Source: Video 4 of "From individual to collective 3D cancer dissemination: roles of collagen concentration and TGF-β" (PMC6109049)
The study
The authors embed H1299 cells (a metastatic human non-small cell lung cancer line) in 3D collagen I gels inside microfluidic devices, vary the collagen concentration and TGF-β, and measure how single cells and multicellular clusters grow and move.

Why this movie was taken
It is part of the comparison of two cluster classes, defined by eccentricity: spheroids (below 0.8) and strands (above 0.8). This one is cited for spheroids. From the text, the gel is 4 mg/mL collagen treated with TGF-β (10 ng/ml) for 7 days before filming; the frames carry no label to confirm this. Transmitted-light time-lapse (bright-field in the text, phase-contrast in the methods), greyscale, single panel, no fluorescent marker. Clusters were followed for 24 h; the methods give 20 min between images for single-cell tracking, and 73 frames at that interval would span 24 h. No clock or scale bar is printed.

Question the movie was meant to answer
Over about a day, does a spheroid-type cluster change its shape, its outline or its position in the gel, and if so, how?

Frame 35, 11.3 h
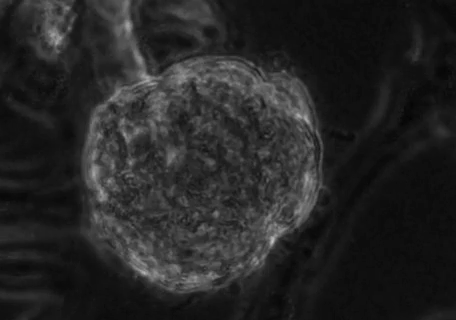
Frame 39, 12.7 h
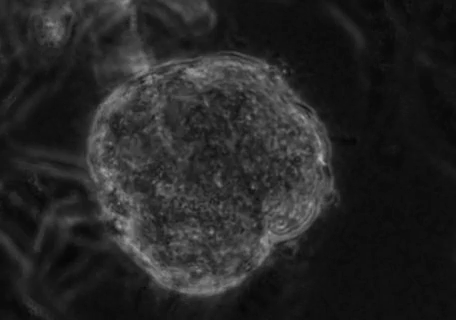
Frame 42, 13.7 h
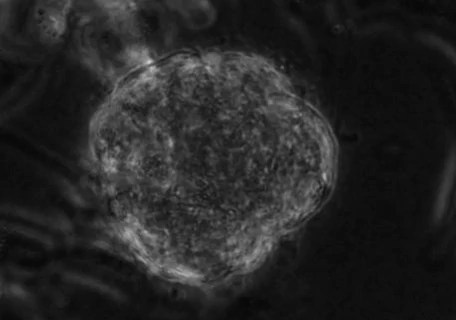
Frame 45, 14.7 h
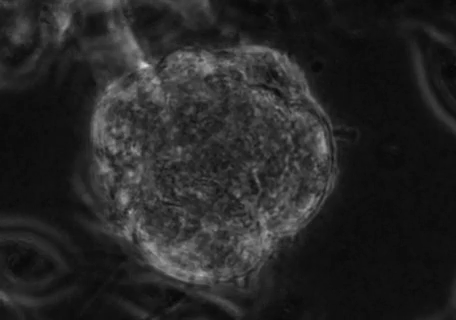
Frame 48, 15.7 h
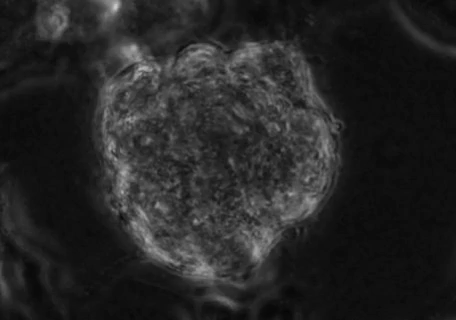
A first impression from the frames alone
An arc-bounded rounded compartment recurs at the same internal place over about twelve hours. Seen: rounded compartments with bright borders appear here from about 10.3-10.7 h, a bright arc bounds the region at 13.0-14.3 h, a similar outline is visible at 16.3 h, and a dark rounded area bordered by bright bodies appears here at 21.3-22.3 h. The notes treated these separately; by eye they occupy nearly the same position. Inference: this may be one durable internal domain, such as a nascent cavity, a dying or fluid-filled zone, or a cohesive cell nodule, inside otherwise rapidly changing tissue. Lasting internal architecture would contradict a uniformly mixing interior.

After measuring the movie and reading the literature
Cell-sized outline reappears at one spheroid spot
In one lung-cancer cell ball filmed for a day, a dark patch about as wide as a single cell, partly edged by a bright line, shows up at one place below the surface, is lost for nearly three hours and then shows again within a few micrometres; whether it is the same object both times could not be tested.

The question is whether this tumour cluster keeps a piece of internal architecture while the rest of its interior changes. The deciding test, following one labelled object in depth through frames 53-60, cannot be run here, and the measurements that could speak for continuity went against it: in those frames the signal falls below the interior norm, the 32-45 patch matches 46-52 only at the 60th percentile, and texture at other places lasts as long.

What is seen is a local structure in two episodes, at one site in one cluster. About 54 px inside the left shoulder, below the contact with the neighbouring strand, frames 33-37 show a dark grainy patch with bright borders, and a bright arc lies beside it through most of frames 38-45. The site ranks first among the interior maxima in 3 of 6 seven-frame windows from 31 to 72, and in none of the 4 windows before. Single frames exceed the 90th percentile in 8 of 14 for 32-45, 3 of 15 for 46-60 and 5 of 8 for 61-68. The averaged patches from 32-45 and 61-68 match at r=0.80 against an interior median of 0.39, and the peaks lie 8-9 px apart. Against this, places nearer the rim sometimes score as high, my first null was lenient, and the site was chosen after looking.

Size is the best clue. Figure 6 prints what looks like the same cluster with a 50 um bar, giving about 0.42 um per pixel, so the outline is roughly 13-21 um wide, cell scale in a ball packed with large nuclei. Similar rounded units appear at the lower-right rim. I infer, at about even odds, that one or a few cells came in and out of view in the shoulder. Published tracks in another line imply about 9 um of wandering in 10 h (my arithmetic), so lingering is not remarkable. Chance or projection, a lobe seam (r=-0.05 with flank radius) and a durable nodule remain open. A cavity or dying zone has no support: no smooth wall, no growth, no label.

By eye, one of two other cluster movies (Video 5) holds a larger rounded body for hours; Video 6 shows transient lobes. Neither is a matched spheroid. The paper describes this movie's shape and wiggling only. Opened studies track cells inside spheroids or measure whole-spheroid texture; what remains new is one recurring outline in one cluster.

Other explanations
Chance reappearance of unrelated texture, or z-projection of an out-of-focus cell or stalk: about 18%. For: post hoc choice, single plane, other places sometimes score as high. Against: first rank in 3 of 6 windows; interior contrast is steady at 0.138-0.161, so no global focus jump explains it.
Seam between the shoulder lobe and the main mass below the contact: about 15%. For: a bright line runs inward from beneath the contact and curves round the site, frames 32-45. Against: flank radius does not follow the ring signal, r=-0.05.
One durable cohesive nodule or cell-in-cell structure: about 12%. For: cross-episode r=0.80 and 0.77; a nodule in Video 5. Against: the 53-60 gap, the 0.42 match to 46-52, change in size and border.
Cavity, fluid-filled or dying zone: about 5%. For: dark centre with bright bodies, frames 64-67. Against: no smooth wall, grainy interior, no steady growth. No viability or fluid label, so untested.

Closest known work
Nearest opened: PMC10350096, labelled cells tracked for 16 h inside MDA-MB-231 and MCF10A spheroids; same subject, interior motility, with speeds and diffusion; differs in cell line, label and compression, and describes no lasting outline in the passages read. What is left as new is only that one cell-sized outline shows twice at one place in one H1299 cluster.
PMC13347032 (opened): brightfield time-lapse texture of H1299 and A549 spheroids over 48 h; whole-spheroid texture at 1.32 um/px, no local compartment in the passages read.
PMC5438690 (opened): individual rounded, dividing and binucleate cells followed live at the periphery of spheroids; other lines.
PMC6109049 (source, opened).
PMC6490704 (not opened; listing only): cell-in-cell in cancers, a lead for a rival.
PMC7968691 (not opened; listing only): model of collagen density and spheroid growth.

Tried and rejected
First persistence map gave no output, rerun at half resolution. Rotated-frame null proved too lenient because frames 2-31 also passed near the rim; ranking among interior maxima in disjoint windows was used instead; the window offset was not varied. Link to shoulder bulging: r=-0.05. Global contrast change: interior SD steady. First segmentation included the contact cell; a larger opening was used before registration and not re-inspected by overlay. Registration is by centroid only, so rotation is uncorrected. No quantitative ring test was run on Videos 5 or 6.

